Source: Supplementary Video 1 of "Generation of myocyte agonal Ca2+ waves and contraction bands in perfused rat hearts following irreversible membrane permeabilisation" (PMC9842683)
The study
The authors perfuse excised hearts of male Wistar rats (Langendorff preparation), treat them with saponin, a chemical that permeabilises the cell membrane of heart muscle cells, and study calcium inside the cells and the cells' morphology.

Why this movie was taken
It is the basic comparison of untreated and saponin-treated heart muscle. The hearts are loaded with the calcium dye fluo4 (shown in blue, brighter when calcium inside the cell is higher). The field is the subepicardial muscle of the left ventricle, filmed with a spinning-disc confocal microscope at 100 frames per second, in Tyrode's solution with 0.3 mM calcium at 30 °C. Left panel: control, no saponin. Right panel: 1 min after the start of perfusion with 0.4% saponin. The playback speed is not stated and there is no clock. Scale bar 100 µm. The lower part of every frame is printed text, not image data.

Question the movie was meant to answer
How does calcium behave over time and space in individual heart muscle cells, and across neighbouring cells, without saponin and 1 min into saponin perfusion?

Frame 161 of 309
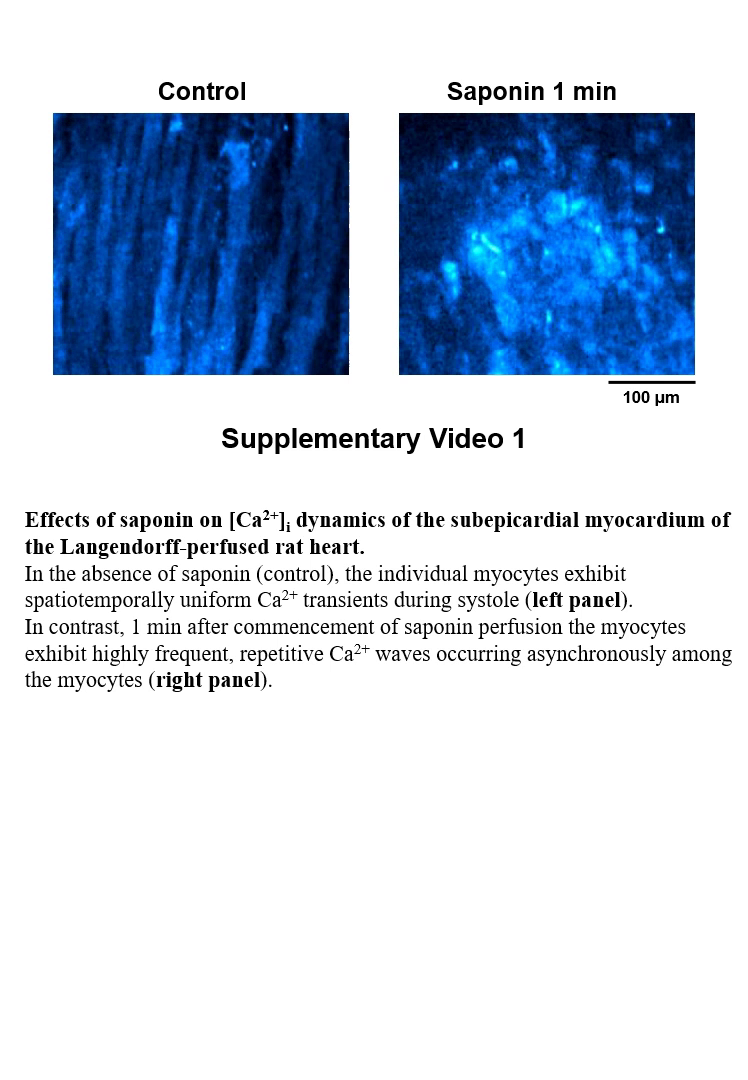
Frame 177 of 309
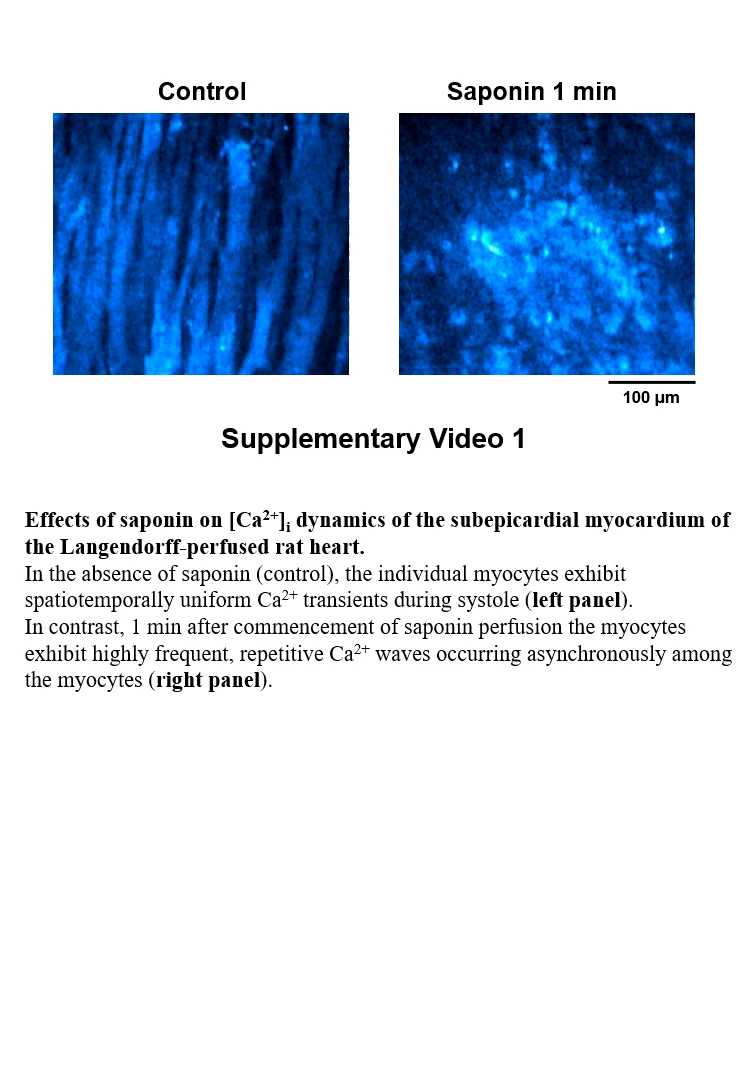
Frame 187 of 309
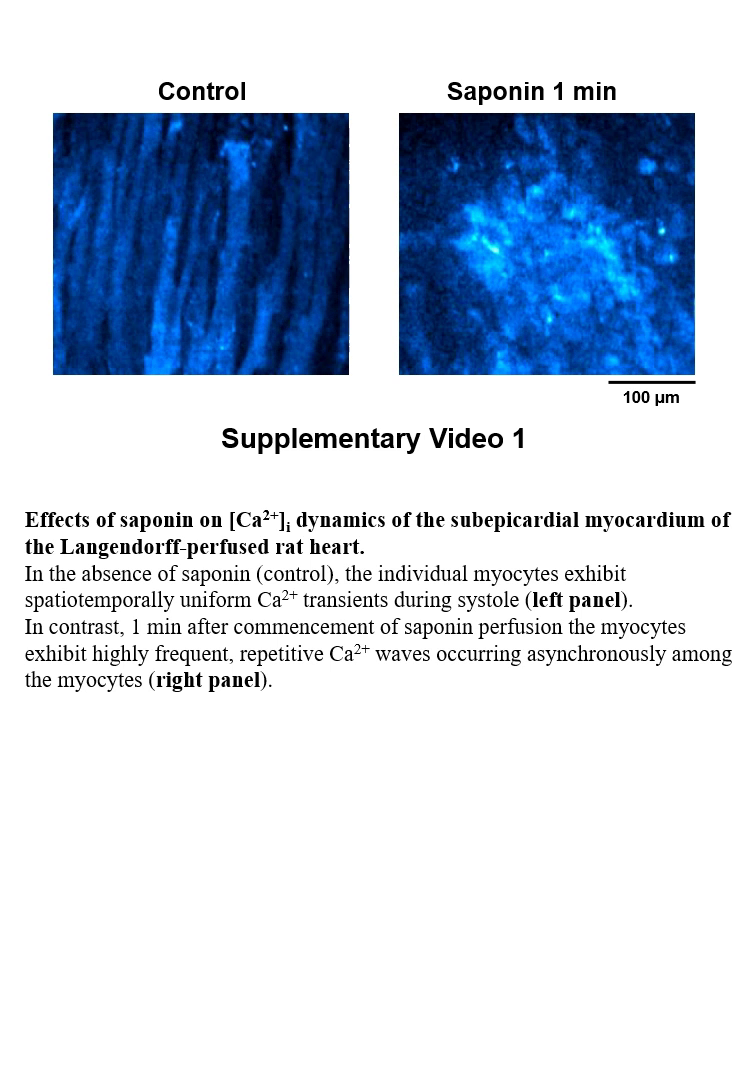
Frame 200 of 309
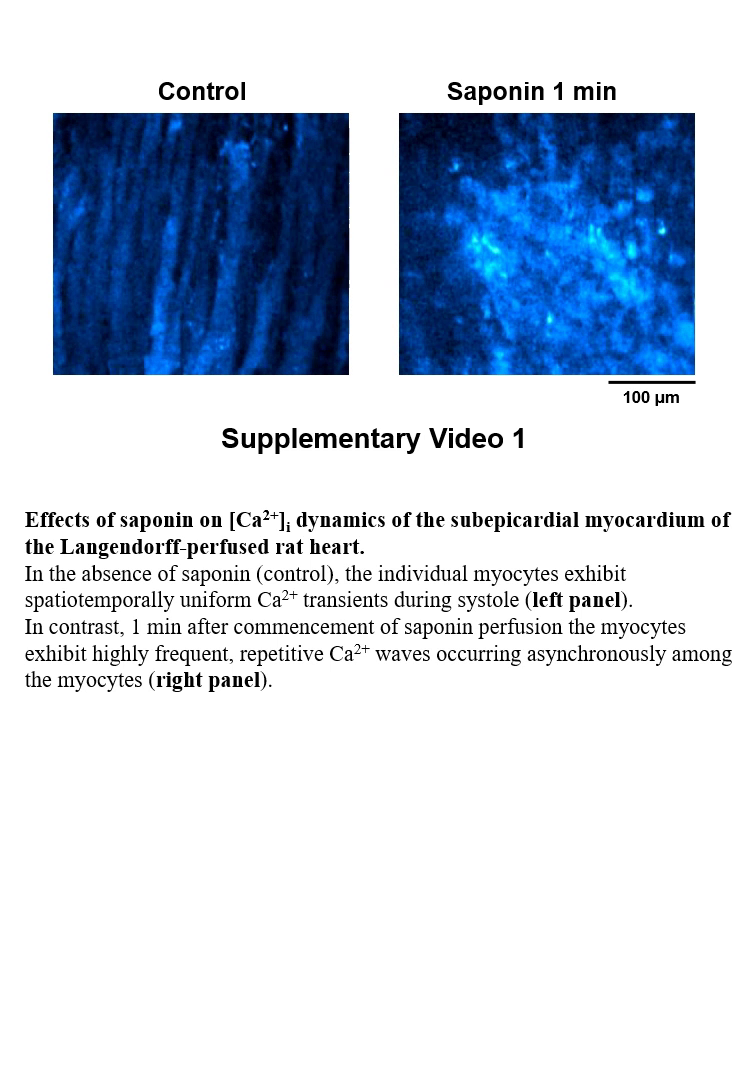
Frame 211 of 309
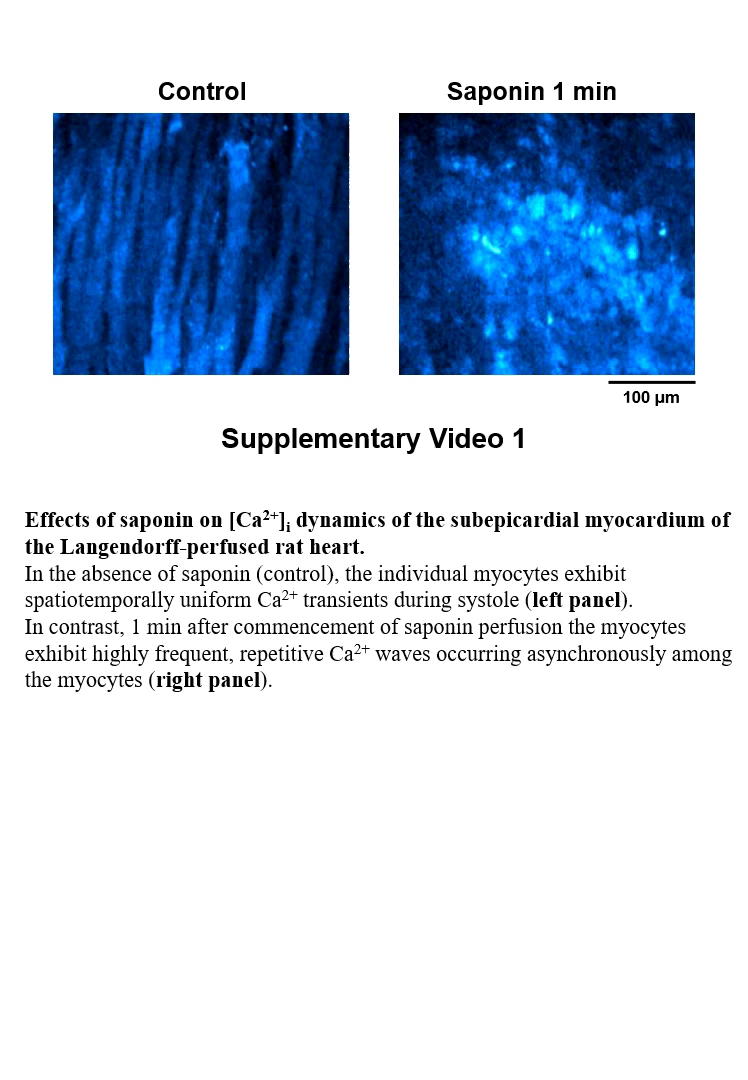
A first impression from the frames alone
Wave rate falls from the bright centre toward the edges. Seen: intervals are about 11 frames on the near flank, 12 to 15 along the upper border, 20 to 40 in the edge cell, and about 55 to 100 in the outer neighbour and far-flank cell. The faster cells lie in or against the brighter region. Inference: if brightness there partly reports higher calcium, the rates may map how far permeabilisation has advanced, perhaps set by local saponin delivery through the vessels. Dye loading, focal depth and overlap of cells could mimic part of this gradient.

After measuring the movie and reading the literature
Calcium wave rate is patchy early after saponin
One minute after a membrane-permeabilising chemical reaches a rat heart, muscle in and beside one bright patch fires calcium waves several times faster than dim muscle 100-200 micrometres away; this was seen in a single field, is not a clean centre-to-edge slope, and its cause was not tested.

What counts against the finding comes first. The fall from centre to edge is not established: once spatial clustering is allowed for, rate against distance gives p 0.10-0.17. Central cells are slower than a crescent on the right and upper flank. The link of rate to brightness is absent at 2 and 4 min and reversed at 6 min, in other fields. No test of leak, depth, dye loading or blood-vessel supply is possible here.

What remains is a real patchiness. Saponin lets calcium into heart cells, which answer with repeated waves. In this field the right-flank cells fire every 10-14 frames, the upper border every 12-19, outer cells every 45-57, and one far-left cell twice, 103 frames apart. Among 38 sampled spots, 9 of 10 fast ones are brighter than the median and 0 of 8 slow ones are; the 20 in between split evenly. On a grid the correlation is 0.54, p 0.029, though p ranges from 0.010 to 0.072 with the peak threshold.

My first time scale was wrong. The source recordings last 5.12 s, and Fig. 1's own 1-s bar agrees, so a frame is about 33 ms. The fastest cell then fires about 164 times a minute, the top of the paper's range, and the slow spots about 12-35.

Are the slow cells at an earlier stage? All 8 have half-decays of about 200-300 ms (rescaled), under the 380 ms of equally slow sites at 4 min and 848 ms at 6 min. They therefore do not resemble the failing cells of 4-6 min. But they decay more slowly than fast neighbours (198 against 104 ms), the same direction as later injury, so an earlier stage is not proved. The speeding-up I cited before fails: 0 of 12 spots show it.

Uneven calcium overload is my best guess, 45%. Depth, haze, dye loading or chance clustering is close behind at 33%. Delivery of saponin through vessels is untested.

The paper reports pooled rates and says waves depend on saponin, calcium and time; it shows uneven mitochondrial loss but no rate map. Its Fig. 1 lines all lie on the upper border and bright flank, with the dim left cropped away, so the slow cells fall outside its plotted 1-min range of about 80-165/min. What is new is small: one field in which wave rate goes with brightness, and a caution about which cells were sampled.

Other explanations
1) Depth, surface curvature, haze or dye loading makes the patch bright, and rate varies by cell or clusters by chance (0.33). For: one field, distance p 0.10-0.17, weak relation inside the patch, slow central ROIs, 10/10 split in the middle group. Against: these do not alter intervals of isolated waves such as A or S. 2) Slow dim cells are the MORE advanced ones (0.10). For: longer decay than fast cells. Against: 0 of 8 above median baseline; 8 of 8 below the 4-min half-decay median. 3) Reverse causality, frequent waves lifting baseline (0.05). For: short intervals leave little time to recover. Against: wave amplitude at most fast ROIs, 15-42 units (K 62), is generally less than the bright-dim difference, and d, h are bright yet slow. 4) Overlapping cells inflate counts (0.04). Against: regular 11-frame trains with clean chevrons; possible for E, P, P2, a, d. 5) Noise peaks (0.03). Would raise dim counts and weaken the trend; but the trend's p does depend on threshold.

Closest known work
Nearest opened: PMC9842683 itself (opened): asynchronous waves, pooled rates, dependence on saponin, calcium and time, uneven mitochondrial loss; and, in its introduction, earlier work by the same group on wave classes set by overload and diverse dynamics after cryoinjury. Left as new: only that in this one 1-min field wave rate goes with local brightness and that dim slow cells fall outside the plotted sample. PMC5852542 (opened, passages): regional acid changes where waves arise in isolated rat myocytes; it cites border-zone waves in cryoinjured and infarcted rat heart (Tanaka 2002, Tsujii 2003; not read, so a rate map there cannot be excluded). PMC4290493 (opened, passages): neighbour-to-neighbour variation of paced transients in intact mouse heart; not injury waves. PMC6062622 (opened, but only a reference passage returned; no test). PMC4488248 (not opened): waves in saponin-permeabilised isolated cells.

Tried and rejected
Time scale of 4.1 s per clip: rejected for about 5.12 s. Speeding-up within the clip: rejected, 0 of 12. Left-right gradient: p 0.23-0.43. Autocorrelation map: noisy for cells with few waves; spectral maps: support the fast crescent only. First Video 2 counts spanned several loops; replaced. Halved frame rate left the 1-min rho at 0.51, so sampling does not explain its absence at 2 min.

